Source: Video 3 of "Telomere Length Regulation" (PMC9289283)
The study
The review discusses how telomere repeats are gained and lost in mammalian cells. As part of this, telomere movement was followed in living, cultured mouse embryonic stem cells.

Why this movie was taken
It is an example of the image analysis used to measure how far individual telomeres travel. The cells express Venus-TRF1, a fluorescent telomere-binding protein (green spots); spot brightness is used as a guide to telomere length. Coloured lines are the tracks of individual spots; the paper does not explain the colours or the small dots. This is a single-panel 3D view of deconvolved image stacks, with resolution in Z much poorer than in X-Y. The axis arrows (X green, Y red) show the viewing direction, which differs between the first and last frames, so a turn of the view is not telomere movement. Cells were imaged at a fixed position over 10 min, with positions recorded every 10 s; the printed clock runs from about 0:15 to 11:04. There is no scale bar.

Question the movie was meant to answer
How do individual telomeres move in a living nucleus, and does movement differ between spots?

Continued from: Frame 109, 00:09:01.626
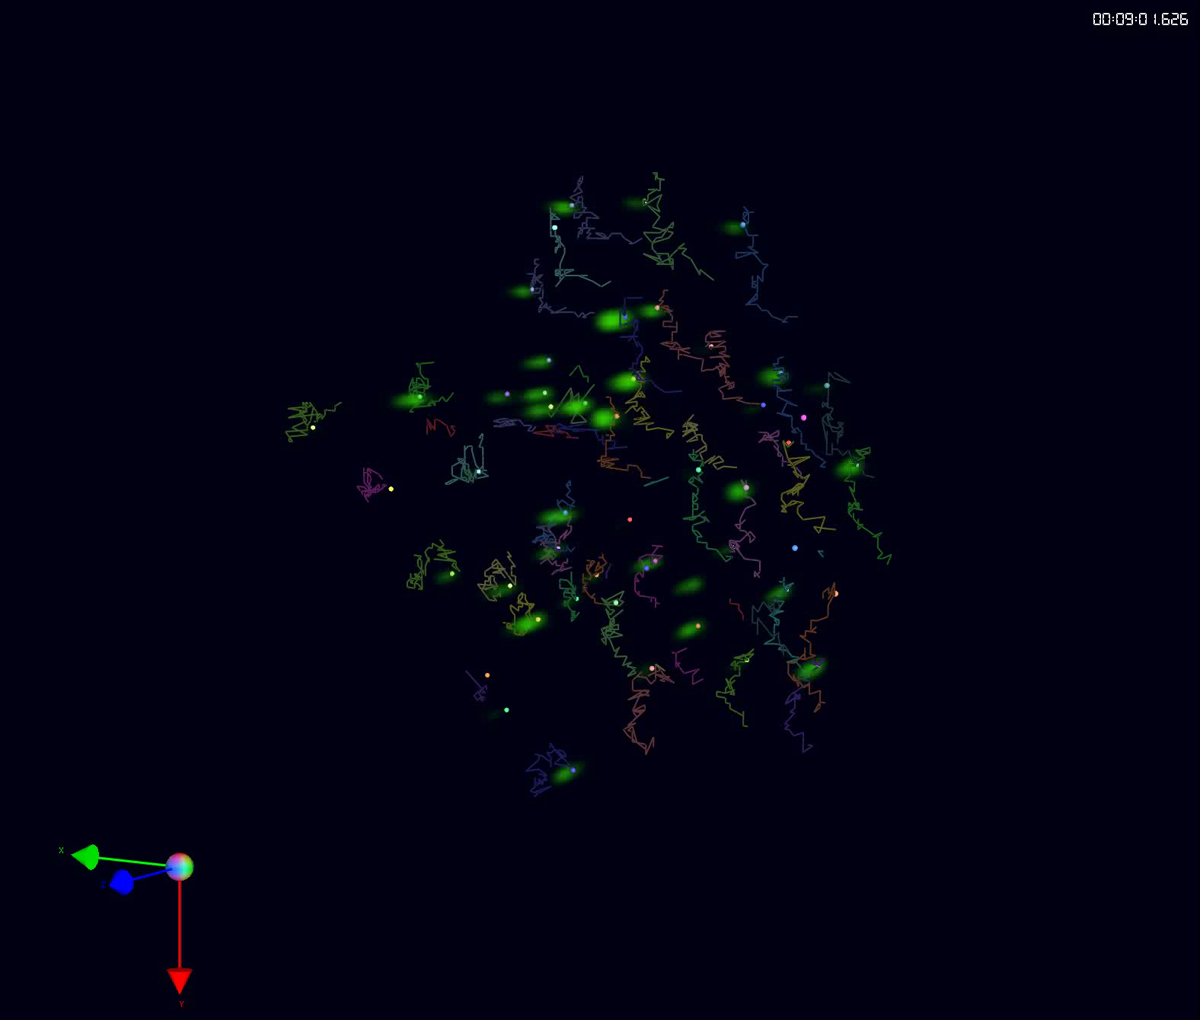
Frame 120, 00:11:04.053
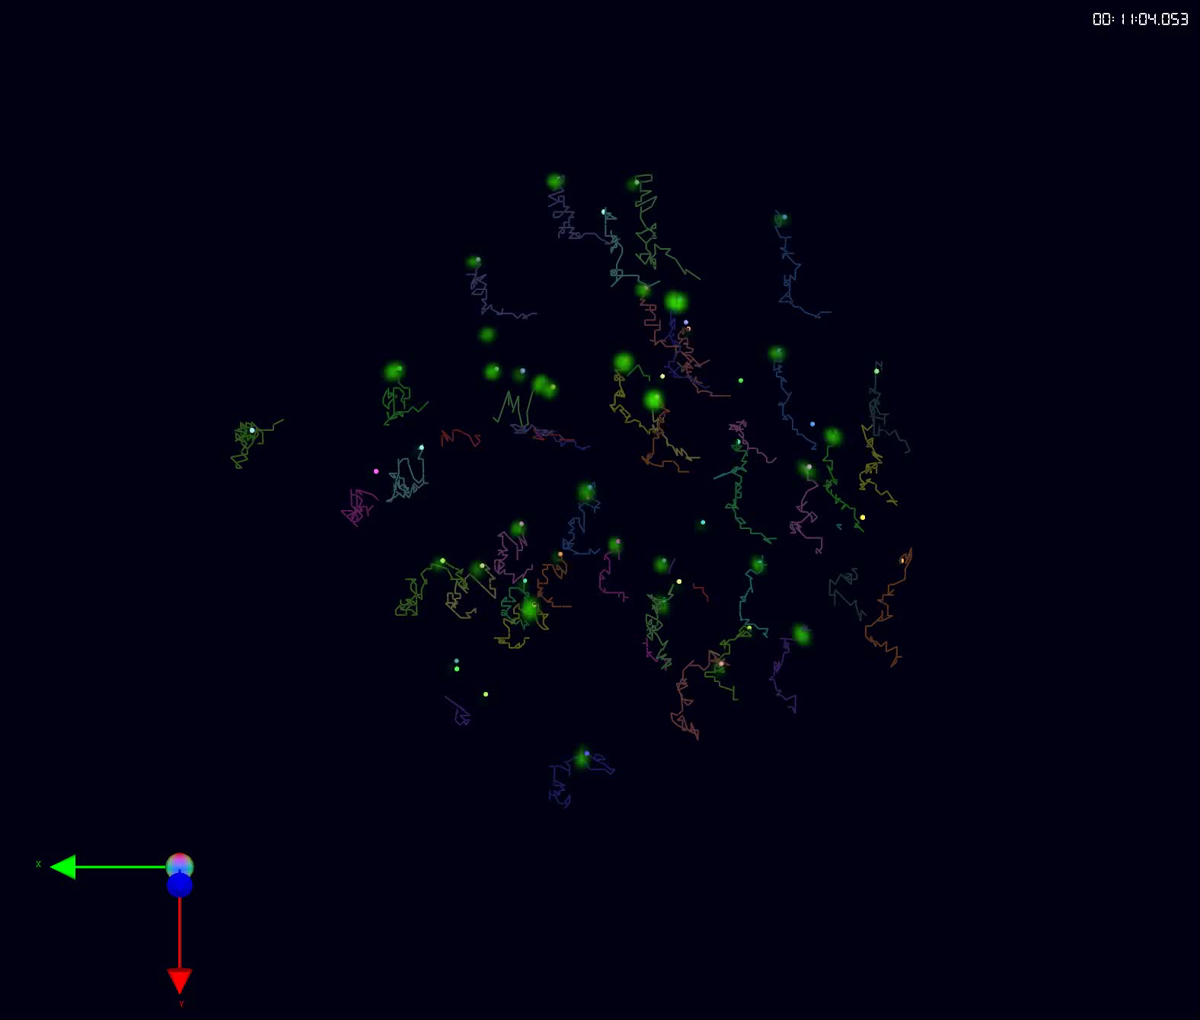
The nucleus is partly unwinding its last turn while drifting upward as a whole. In the first half minute after 9:01, left-side telomeres and the lowest one climb their tracks while several right-side ends hardly advance. This is a turn of about one and a half degrees, clockwise in this reversed view, and undoes only about a third of the twist just before it; a slower unwinding of about one degree follows. The shared rise continues in small steps, including one between about 9:52 and 10:12 and another around 10:33-10:43, after which most ends nearly stop. The same unwinding in the first pass, now seen from behind, supports rocking of one body, perhaps from fluctuating cytoskeletal forces; stage drift could supply the shared rise. Over the full ten minutes the turns do not cancel: the nucleus ends about eight degrees from its starting orientation.

Face-on, the spots are nearly round and the crowded centre resolves into several telomeres. Two close ends there separate only after about 10:42; with the view still turning, parallax is likelier than dissociation.

Most telomeres finish near the far ends of their tracks. Together, the paths suggest large shared nuclear motion with smaller, reversible local wandering, so independent mobility needs that shared motion removed. Tracks ending on almost no visible Venus-TRF1 remain least reliable.

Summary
Shelterin containing Venus-TRF1 marks telomeres in a living mouse embryonic stem cell nucleus. Each telomere is the tip of a crowded chromatin fibre, so its path combines local wandering with movement of the whole nucleus. The recording plays twice, first from a fixed view, then from a turning one.

The nucleus shifted sideways while turning about three and a half degrees clockwise, mostly in the first minute and a half, then drifted mainly upward. It rocked as it went: it turned clockwise from about 3:07 to 4:28 and back by 5:49, turned clockwise sharply after 6:19, relaxed slightly, twisted fastest between 8:21 and 9:01, and then only partly unwound. It finished roughly eight degrees clockwise of its start. It also probably tipped in depth, most clearly near 2:46. Cytoskeletal forces or whole-cell movement may drive this; stage drift could supply the shared shift but not the turns.

On top of this, neighbouring telomeres changed spacing. Two bright central ends moved apart unsteadily until about 9:01, then closed by more than a third, to about their starting spacing, by 10:53, consistent with tethered wandering. The turning view showed that many apparent mergers and separations were parallax. The total signal halved, probably through bleaching.

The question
The movie answers this partly. Telomeres move in small, erratic steps added to larger, shared nuclear motion. Path shapes clearly differ at 0:15 and 11:04: long and aligned on one flank, compact on the other. Much of that contrast arises because drift and rotation add on one flank and nearly cancel on the other.

Once each step's shared shift and turn are removed, residual motion still differs between spots. Dimmer spots wander somewhat more: over half a minute to a minute their mean squared displacement is about one and a half times that of bright ones, a moderate correlation that survives allowing for position in the nucleus. This agrees with the study's own description of its companion movies and with human cancer cells, where shorter telomeres move more (PMC2585561). Here it is only suggestive, because this is one nucleus and dim spots are harder to localize and follow. Side-on steps at 4:58 reveal poor depth precision, and without a scale bar absolute mobility cannot be given.

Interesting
First, the nucleus rocks, yet its clockwise turns outweigh the reversals. This could reflect fluctuating but biased cytoskeletal pull. I am confident of the turning, but not of its cause. A lamina or histone marker with fixed beads would separate nuclear from stage motion; acute actin, microtubule or LINC-complex disruption would test the forces.

Second, a bright right-flank pair at similar depth roughly keeps its spacing, widening only slightly late on, while the central pair separates and returns. Neighbouring chromatin may differ in stiffness or tethering. Confidence is low to moderate, because depth contributes. Pair-distance analysis with faster imaging and better depth resolution, plus chromosome-specific labels, would test this.

Third, single spots seen face-on resolved into several telomeres as the view turned, for example by 1:16. Overlap can therefore mimic a longer telomere and blur any link between brightness and mobility, while missed dim ends may bias tracking toward brighter ones. I am fairly confident of the overlap, less of the bias. Super-resolution imaging followed by quantitative telomere FISH on the same nucleus would test both.

